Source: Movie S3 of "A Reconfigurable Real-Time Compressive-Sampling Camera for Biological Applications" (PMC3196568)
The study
The authors build a camera around a randomly addressable 64×64 pixel CMOS sensor. It reads a chosen region of interest (ROI) at high speed while scanning the full frame slowly. They test it on live, nearly transparent Daphnia (water fleas).

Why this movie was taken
It is the high-speed ROI recording of the heart of a live Daphnia in a small chamber, under white light from above, with a 4× 0.13 NA objective. There is no stain or label. The ROI is 512 pixels, and the rest of the 64×64 field is expected to be blank. Capture was at 1572 fps (about 0.64 ms per frame, 60 µs exposure), with playback at 25 fps. The frames appear to be differential images, made by subtraction over the previous 15 frames, so signal reports change in brightness (movement), not anatomy. About half of the file's frames seem to be repeats, so the real time per file frame is unsure. No clock or scale bar is given.

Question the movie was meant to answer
Where and when does the signal change within the heart region during beating, at this frame rate?

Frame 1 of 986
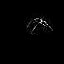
The *Daphnia* heart is a small, single-chambered muscular sac lying dorsally, behind the head, in a blood-filled pericardial sinus. From other work, it is myogenic, meaning that its rhythm arises within the heart itself (PMC12173499), and typically beats several times per second, with about 455–460 beats per minute reported in two *Daphnia* species (PMC9265036). When the muscle relaxes, haemolymph enters through a pair of slit-like ostia; when it shortens, the ostia close and haemolymph is driven forward toward the head, then returns through open body spaces without a closed vessel loop.

The recording asks which parts of the wall move, and when, within single beats. At 1572 fps, a 15-frame subtraction spans about 10 ms, a small part of a typical beat, so a resting wall should be dark and a moving edge bright. About half the recorded values are exactly zero, so probably only one sign of change is kept.

The heart region is already in motion here, and unevenly. Change follows an arch with two sloping flanks, strongest near its top and along one flank and weaker on the other. The arch is probably heart wall, and its paired strands are more likely two tissue borders than one edge's old and new positions. The region read out stops just below the arch, so the lower wall is not recorded and darkness there says nothing about it. One differential frame cannot separate contraction from filling, or exclude a contribution from body movement.

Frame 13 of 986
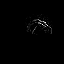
The heart wall is still moving, and its motion is becoming better coordinated along one flank. The broken patches near the top of the arch join into two nearly parallel strands running down the stronger flank, so neighbouring stretches of wall now appear to move together. The outer strand settles toward the inside of the heart and its lower end bends inward, while signal on the opposite flank weakens, both along its outermost part and along its inner strand. This inward drift would suit muscle shortening around the lumen, so early or mid contraction is my guess; a difference image shows which edge changed, and only the drift of that edge hints at direction.

The interval lasts about 8 ms, or half that if file frames repeat, shorter than the roughly 10 ms subtraction lag. The strands keep similar spacing as they shift, which suits two borders moving together. The uneven flanks could reflect regional differences in shortening, wall orientation or contrast. Whole-body drift alone would not easily explain the changing shape.

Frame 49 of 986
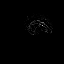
The heart wall is slowing over most of its stronger flank, as expected when a stroke nears its end or a turnaround, although this fading alone does not say which phase follows. Both strands there dim and break up while settling a little further toward the interior. The opposite flank takes a different course: its straight inner strand first brightens again and edges inward, and the outer border that had been weakening gains a rounded outline beside it. Both then fade, the outline outlasting the strand. The two sides are therefore not moving in step. This could reflect slightly staggered contraction, or wall being pulled passively as its neighbour slows.

The paired strands dim without clearly converging. One slowing edge should bring its old and new positions together, so two tissue borders seem likelier. Near the crest the inner strand briefly joins the arch in a small hook, probably local bending, which straightens as the outer strand reconnects. A small spot on the inner strand stays active, perhaps a high-contrast patch of wall, but too small to identify. All this took about 23 ms, or half that if file frames repeat, so motion can subside within a small part of a beat.

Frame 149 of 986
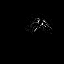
The heart comes almost to rest and then starts the opposite stroke, one that builds more slowly. The wall signal fades nearly everywhere, reaching its minimum about halfway through the interval, which fits a turnaround between shortening and refilling, when wall speed falls close to zero. Just before this, the opposite flank's straight inner strand shows faintly once more. Motion then reappears as a smooth band along the crest and runs down the outer wall of the weaker flank. That outer wall dims as the inner spot, both borders of the stronger flank and the opposite inner strand brighten, well above their strength at frame 49 although the peak stays below that of the first stroke. The interval lasts about 64 ms, or half that if file frames repeat.

The crest steps slightly outward as it moves, so elastic widening of the sac is a better guess than a second contraction. The outside-first restart could mean outer tissue yields first; because one site fades while another rises, fixed local contrast cannot explain the whole order. The once-continuous arch is now separate, steeply angled segments with a gap between them, so neighbouring regions probably move at different speeds or directions. The inner spot faded and returned, brighter, so it follows the beat; a wall fold or ostial lip is possible.

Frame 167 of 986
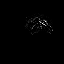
The heart is still mid-stroke, and this stroke looks like relaxation and refilling. On the weaker flank, the strong inner strand fades while a parallel strand farther from the lumen takes over, and near the crest the faint arch gives way to one lying farther out. The outer edge of the stronger flank also shifts slightly outward. Opposite sides moving apart suits an expanding sac better than whole-body drift. If so, elastic recoil and suspensory tissue are probably widening the wall as haemolymph enters, though neighbouring structures moving in turn could mimic expansion.

The inner spot brightens, stretches and joins an oblique row parallel to the stronger flank. It therefore looks less like an isolated patch and more like part of a continuous border or fold; an ostial lip remains possible. Motion at the weaker flank's inner strand fades first while this row stays active, so slowing is again regional. The interval lasts about 11 ms, or half that if file frames repeat, similar to the subtraction lag, so some signal still reflects earlier movement.

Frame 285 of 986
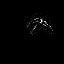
The heart runs down its stroke, pauses, then starts a new stroke abruptly, a sequence that fits late filling, diastolic rest and the next contraction. Crest and flank motion fades together and the wall stays nearly still, apart from a faint curved strand beside the crest and the crest's own faint edge, which creeps outward and may mark slow final filling. Contraction then takes only about 12 frames to rise from a tenth to nine tenths of its full strength. The site beside the crest becomes active first, with the inner strand, crest and stronger flank following within 2–4 frames. The subtraction does not delay a start, but this site also has the strongest contrast, so earliest detected need not mean first excited.

The crest drifts inward from its filled position within the new stroke, as expected if active muscle is shortening around a filled sac. The longer pause and sudden onset strengthen the refilling reading. The brightest part is a compact crescent beside the crest, perhaps a folding wall or closing ostial lip.

Frame 1 also matches this contraction, closest to frame 289, so one cycle takes 288 frames: about 180 ms, or 90 ms if file frames repeat. Bright sites stay lit for about 16 file frames, as a 15-frame subtraction counted in file frames would give, and 180 ms also suits reported *Daphnia* rates, so I favour the longer time.

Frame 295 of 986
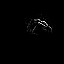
The heart goes further into its new stroke, and wall motion becomes organised along the stronger flank, as expected if the muscle there is now shortening as a unit. The crescent beside the crest breaks apart: its upper part links the crest to the outer border, and its lower part joins the inner row. Two nearly parallel strands result, while the crest settles toward the lumen and the outer strand's lower end bends inward. The opposite flank's inner strand dims in place, so that side is probably slowing or moving less.

The crescent now looks less like a separate ostial lip than I suggested, and more like wall caught between the two borders at stroke onset; a briefly moving lip remains possible.

This pattern closely resembles frame 13, which strengthens the idea that the heart has returned to the same phase one beat later. The change took only about 3–6 ms, within the subtraction lag, so part of it may be the difference window filling with new motion.

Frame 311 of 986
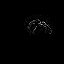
The heart's shortening stroke seems to be losing speed on the stronger flank while continuing on the opposite side. Both strands of the stronger flank dim and break up as they settle slightly toward the lumen, without clearly converging, which still favours two tissue borders. The opposite flank's inner strand brightens and also shifts inward, and a rounded border builds outside it. I read that side as slowing in the last note; it now looks more like a later phase of motion.

Inward movement from both sides suits a narrowing sac, although a shared shift of the heart along its axis could contribute. The staggered motion could be delayed muscle activation or wall pulled passively by its neighbour.

Beside the crest, the two borders join in a small hook and the outer one separates from the crest. This is probably local bending; an ostial lip is possible, but the hook spans only a few sensor pixels. The rounded outline recalls frame 49, further support for a repeating sequence.

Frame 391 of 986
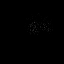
The heart runs through the rest of its stroke and comes almost to a stop, which fits contracted wall pausing before it refills. The abrupt start and gradual decline suit muscle that shortens fast at first, then slows as it nears its shortest length and its activation wanes. As the crest fades, its remaining signal keeps settling toward the lumen, so this still looks like the end of contraction. A nearly dark frame shows only that wall speed is low; the muscle could still be tense.

My last note read the stronger flank as finishing first, but its two borders stay active after the opposite inner strand first fades, the inner border being more persistent. The order then reverses: while the stronger flank's borders break up, the opposite inner strand comes back as a faint, broken line that becomes continuous just before the lull, as the first beat's inner strand did. This may be a late inward pull or the first sign of relaxation; its direction cannot be read. The hook beside the crest straightens early, as expected of transient bending.

The lull comes at about the same delay after the frame 13-like pattern as in the previous beat, strengthening the repeating cycle. The scattered spots left could be small residual motion, blood cells or sensor noise.

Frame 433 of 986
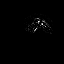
The heart leaves its contracted pause and starts what is probably relaxation and refilling, building gradually rather than with contraction's sudden onset. That suits recoil taking over as muscle tension wanes, with suspensory tissue widening the sac and haemolymph entering.

Movement begins as a faint patch at the crest and spreads into a smooth arch down the outer wall of the weaker flank. It then shifts to the inner spot and the weaker flank's inner strand, which reaches full strength by the end of the interval while both borders of the stronger flank are still building. The outer arch leads the inner structures by about 22 frames, roughly 14 ms or half that with repeats, and fades while they brighten. Local contrast alone cannot explain that order, which repeats the first beat's. The outer wall may yield first and deeper folds follow, though a wall turning relative to the light is possible.

The crest also steps slightly outward, supporting expansion. The pattern resembles frame 149 about 284 frames later, nearly the same interval as between contraction-like patterns, so the rhythm looks steady. No ostial opening can be resolved.

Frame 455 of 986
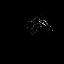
The heart continues what is probably refilling, with its two sides widening apart while motion slows regionally. The weaker flank's inner strand, already at full strength as the stronger flank was still building, is first to fade. Fainter, broken strands take over farther from the lumen, and the crest's arch gives way to one lying farther out. On the stronger flank, the outer border first moves as one long, straight edge, then shifts slightly outward and breaks up toward its lower end. Outward shifts on both sides suit recoil and suspensory pull opening the sac better than whole-body drift, though successive movement of separate folds remains possible.

The inner spot again lengthens into an oblique row, which extends toward the crest and nearly joins the outer border there around a still gap. This favours a continuous fold straightening as the wall stretches over an isolated ostial lip. The pattern closely repeats frame 167, 288 frames later, so the regional order of slowing appears reproducible between these two beats.

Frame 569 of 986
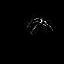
The heart finishes what is probably refilling, rests relaxed, then contracts again. Motion recedes to the stronger flank's long outer border and the crest, with the weaker flank's inner strand briefly showing again, then nearly stops for about a quarter of the cycle. From other work, this heart is myogenic (PMC12173499), so its pacemaker is probably building toward threshold while the wall looks still.

The faint curved strand beside the crest keeps moving through most of the pause, extending toward the stronger flank, while the crest's edge creeps outward; both suit slow final filling. The bright crescent then appears almost at that site. I now favour one wall border or fold moving slowly in filling and fast in contraction, although an ostial lip could also do both.

Onset remains abrupt. The crescent site again becomes active first, with inner strand, crest and stronger flank joining within 2–4 frames, or about 1–3 ms, and the weaker outer wall slightly later. Its lead has now repeated, but its strong contrast would also make it detectable first, so it need not mark where excitation begins.

The frame 285 pattern returns 284 frames later and onset 286 frames after the last, strengthening a steady rhythm of about 5.5 beats per second, or 11 if file frames repeat.

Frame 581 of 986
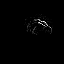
The heart carries its third recorded contraction from onset into coordinated shortening, and the regional order again repeats. The crescent beside the crest shrinks to a compact spot that joins the outer border, while its lower end merges into the inner row, leaving two nearly parallel moving borders along the stronger flank. The crest settles toward the lumen and the outer border's lower end turns inward, as expected if circumferential muscle is narrowing the sac.

The opposite flank's inner strand dims. In the previous beat that side brightened again later, so this is probably a lull within the stroke rather than its end there.

The pattern matches frame 13 two beats, about 570 frames, later, so neither timing nor wall shape has drifted visibly. Such repeatability suits a steady pacemaker driving a fixed muscle arrangement, although fixed optical contrast would also favour the same bright sites. The change took about 4–8 ms, within the subtraction lag, so it cannot show how excitation spread.

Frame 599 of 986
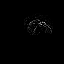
The heart carries this contraction into its slowing phase, and motion again persists on the opposite side as the stronger flank slows. The stronger flank's two borders dim and break up while edging toward the lumen. Meanwhile the opposite inner strand briefly brightens and shifts inward before fading, confirming that its earlier dimming was a lull within the stroke. A rounded border grows outside it over the same period, outlasts it and links with the crest.

That outer wall was also active at this contraction's onset, dipped, and now moves a second time nearer the lumen, so it is not simply a late mover. Wall crossing successive high-contrast positions, a second pull from neighbouring muscle, or staggered activation could each give two pulses. Its early start in refilling would suit strain stored here and released first, but nothing in the movie measures strain.

The hook beside the crest re-forms as the outer border separates from it, at nearly the same delay as in the last beat. Its return favours a fixed bending site, perhaps near an attachment or ostium, over chance distortion. The interval lasted about 6–11 ms, comparable to the subtraction lag, so the sequence is clearer than the exact delays.

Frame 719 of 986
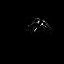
The heart finishes its third recorded contraction, pauses nearly still, then begins what is probably its third refilling. The hook beside the crest straightens first and motion in the outer walls subsides. The stronger flank's inner border again lasts late, but the opposite inner strand then reappears as a faint continuous line, as it did before the last lull, and is the clearest movement left just before the wall goes almost dark.

Motion returns along the crest and the weaker flank's outer wall. That wall then fades as the crest steps outward and strong motion appears in the inner spot, the opposite inner strand and both borders of the stronger flank. This repeated outside-to-inside order, again with a lead of about 20 frames, supports the idea that outer tissue recoils first. The lull suggests recoil is not immediate, probably because muscle tension must fall before suspensory tissue can widen the sac; still, tension is not measured here, and folds turning relative to the light could contribute.

The pattern closely resembles frame 433, 286 frames earlier. Pause and refilling are therefore as regular as contraction onset, as expected if each relaxation follows its beat at a fixed delay.

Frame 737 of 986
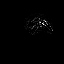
The heart is in the middle of what is probably its third recorded refilling, widening while motion subsides unevenly around the sac. The weaker flank's inner strand again fades early, and fainter strands appear farther from the lumen. A broken outer arch also emerges beyond the one that had faded. The outside-to-inside order in my last note therefore describes only the start of this stroke: outer tissue moves again later, perhaps pushed or drawn outward as the chamber fills.

Below the crest, the bright wall patch dims while a neighbouring spot strengthens toward the inner row. The row's central spot stretches obliquely, and a thin strand extends it down the stronger flank. This hand-over suits a connected fold straightening under stretch, although one edge crossing successive sensor pixels could look similar, and an ostial lip remains possible. The stronger flank's outer border briefly straightens, then fragments.

The sequence again matches frames 167 and 455, so regional refilling has now repeated over three beats.

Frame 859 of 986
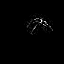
The heart completes what is probably its third recorded refilling, rests relaxed, then starts a fourth contraction. The broken outer arch noted last time joins into a continuous band over the crest and weaker flank as inner motion weakens. Outer tissue therefore moves late in this stroke too, as expected if the sac is still being drawn or pushed outward, and then nearly everything fades.

Through the pause the faint strand beside the crest again outlasts the rest, and the bright crescent appears almost where it lay. This repeat favours one fold that creeps in filling and snaps in contraction. That site is again the first to become active, 2–4 frames ahead of the inner strand, crest and stronger flank, though its strong contrast could explain the lead. The crest and the stronger flank's outer border then drift toward the lumen, again suiting shortening.

The weaker flank's inner strand moves along nearly its whole length within about 4–8 ms of near-stillness, so excitation probably reaches that wall almost together, though a fast travelling wave could look the same at this resolution. Onset comes 288 frames after the last, against 286 for the interval before, suggesting that the pacemaker, not just the stroke, is steady.

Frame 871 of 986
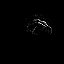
The heart drives its fourth recorded contraction from onset into coordinated shortening. As before, the crescent shrinks to a compact spot and is absorbed into the outer border, while its lower end joins the inner row. That leaves two continuous, evenly spaced borders along the stronger flank; their beading probably reflects sensor pixels, not muscle cells. The crest and outer border settle toward the lumen, as expected of circumferential muscle narrowing the sac.

Motion also extends down the outer border into an inward-bent lower end that strengthens last. Delayed activation or passive pull from the wall above could explain this, but the change took only about 4–8 ms, within the subtraction lag, and the bend lies at the rim of the region read out.

The opposite inner strand dims, then recovers slightly and lies closer to the lumen, probably the start of the rebound seen after earlier lulls. The pattern matches the previous contraction 288 frames on, so wall mechanics and rhythm both remain steady.

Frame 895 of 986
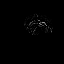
The heart's fourth recorded contraction passes into its slowing phase, and motion again persists on the opposite wall as the stronger flank slows, now in all four beats. The stronger flank's two borders dim, break up and settle toward the lumen. Meanwhile the opposite inner strand brightens, edges inward and fades, and a rounded outer wall grows beside it. The two rise together and the outer wall simply outlasts the strand, so passive stretch of one by the other is not required and near-simultaneous activation stays possible. The outer wall later flattens and gains a parallel inner companion, probably a second tissue border.

The hook beside the crest re-forms at the same phase as before, then straightens as the outer border bends toward it around a still gap. This suits a fixed fold or attachment buckling as the sac narrows; an ostium cannot be resolved. A small spot also moves outside the crest with no counterpart in the last beat, perhaps a blood cell in the pericardial sinus. The interval lasted about 8–15 ms.

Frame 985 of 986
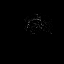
The heart finishes its fourth recorded contraction, pauses almost still, and starts what is probably a fourth refilling as the recording ends. The crest and the stronger flank's outer border first join into one slope, as expected once the bend between them has pulled straight. Motion then fades nearly everywhere, and for the fourth time the opposite inner strand reappears faintly just before the lull.

After the lull, motion builds from a faint patch at the crest into an arch down the weaker flank's outer wall, while inner borders are only beginning to move. Recoil and suspensory pull as muscle tension wanes would explain this. The outer-first start has now recurred in all four refillings, supporting a fixed relaxation order, though not its cause.

Two small spots behave differently from the wall. One, outside the crest, stays active through the lull and creeps toward the crest until it meets the crest's end. The other brightens below the stronger flank's inner row. Neither has a clear counterpart at the same phase of the earlier beats, so passing blood cells are likelier than wall or suspensory tissue, though neither is identified.

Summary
The *Daphnia* heart is a single muscular sac. From other work, its own rhythm (PMC12173499) drives shortening that ejects haemolymph. Elastic recoil and suspensory tissue then widen it, and haemolymph enters through the ostia.

The movie covers about three and a half beats. The heart is already contracting at frame 1 and starts similar strokes near frames 275, 561 and 849. Each starts abruptly along the crest and both flanks, becomes organised along the stronger flank, then persists on the opposite side as that flank slows. A near-still, contracted pause follows, entered with a last faint movement of the opposite inner strand. Probable refilling then builds more gradually from the crest and outer wall (from about frames 109, 399, 683 and 969) and leads into a longer relaxed pause, during which the crest still creeps outward.

Contraction starts 286 and then 288 frames apart: about 180 ms, or 5.5 beats per second. That becomes 90 ms and 11 beats per second if half the frames are repeats, but bright sites stay lit for about 16 file frames, which fits a 15-frame subtraction without repeats. No drift in rhythm or wall shape is visible. Several sides of the wall move inward together in one stroke and outward in the other, and a full-field recording of what appears to be the same heart shows its outline doing so. Contraction and refilling are therefore well supported, although neither muscle tension nor blood flow through the heart is seen.

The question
The movie answers this partly. Where signal changes is clear for the part read out: along the crest, paired borders of the stronger flank, the opposite inner strand and the outer wall. The lower wall lies outside the region read out, so it is not tested. Frames 1 and 285 show nearly the same early-contraction pattern. Frames 455 and 719 show different moments of probable refilling, and frame 985 shows its outer-first start.

When it changes is clear as a sequence: two bursts per beat separated by unequal lulls, with contraction rising in about 12 frames and refilling over several times as long. At contraction onset the site beside the crest is detected first, 2–4 frames before most other regions, but strong contrast could explain this. Absolute times carry the repeat uncertainty, and the signal appears to show only one sign of change, so direction comes from drift of edges, not from brightness.

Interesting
1. The outer wall restarts about 20 frames before the inner borders in refilling (frames 115–149, 403–433, 691–719). Stretched outer tissue may recoil first. The order is fairly certain, the cause is not. Calcium imaging with unsubtracted video, or cutting suspensory strands, could separate recoil from delayed muscle relaxation.

2. As the stronger flank slows, the opposite wall, already active at onset, moves a second time (frames 20, 311, 599 and 885). This could be staggered activation, passive pull, or wall crossing a second high-contrast position. I am fairly confident of the second pulse, though tilt of the heart could contribute. Voltage or calcium imaging from two viewing angles would test it.

3. A site beside the crest moves faintly through the relaxed pause, brightens as a crescent at contraction onset (frame 285), then hooks as the stroke slows. One fold or attachment could creep in filling and snap in contraction; an ostial lip is possible. Its recurrence is convincing, its identity a guess. Higher-magnification imaging with tracer particles in the haemolymph would show whether flow passes there and stops when it snaps.

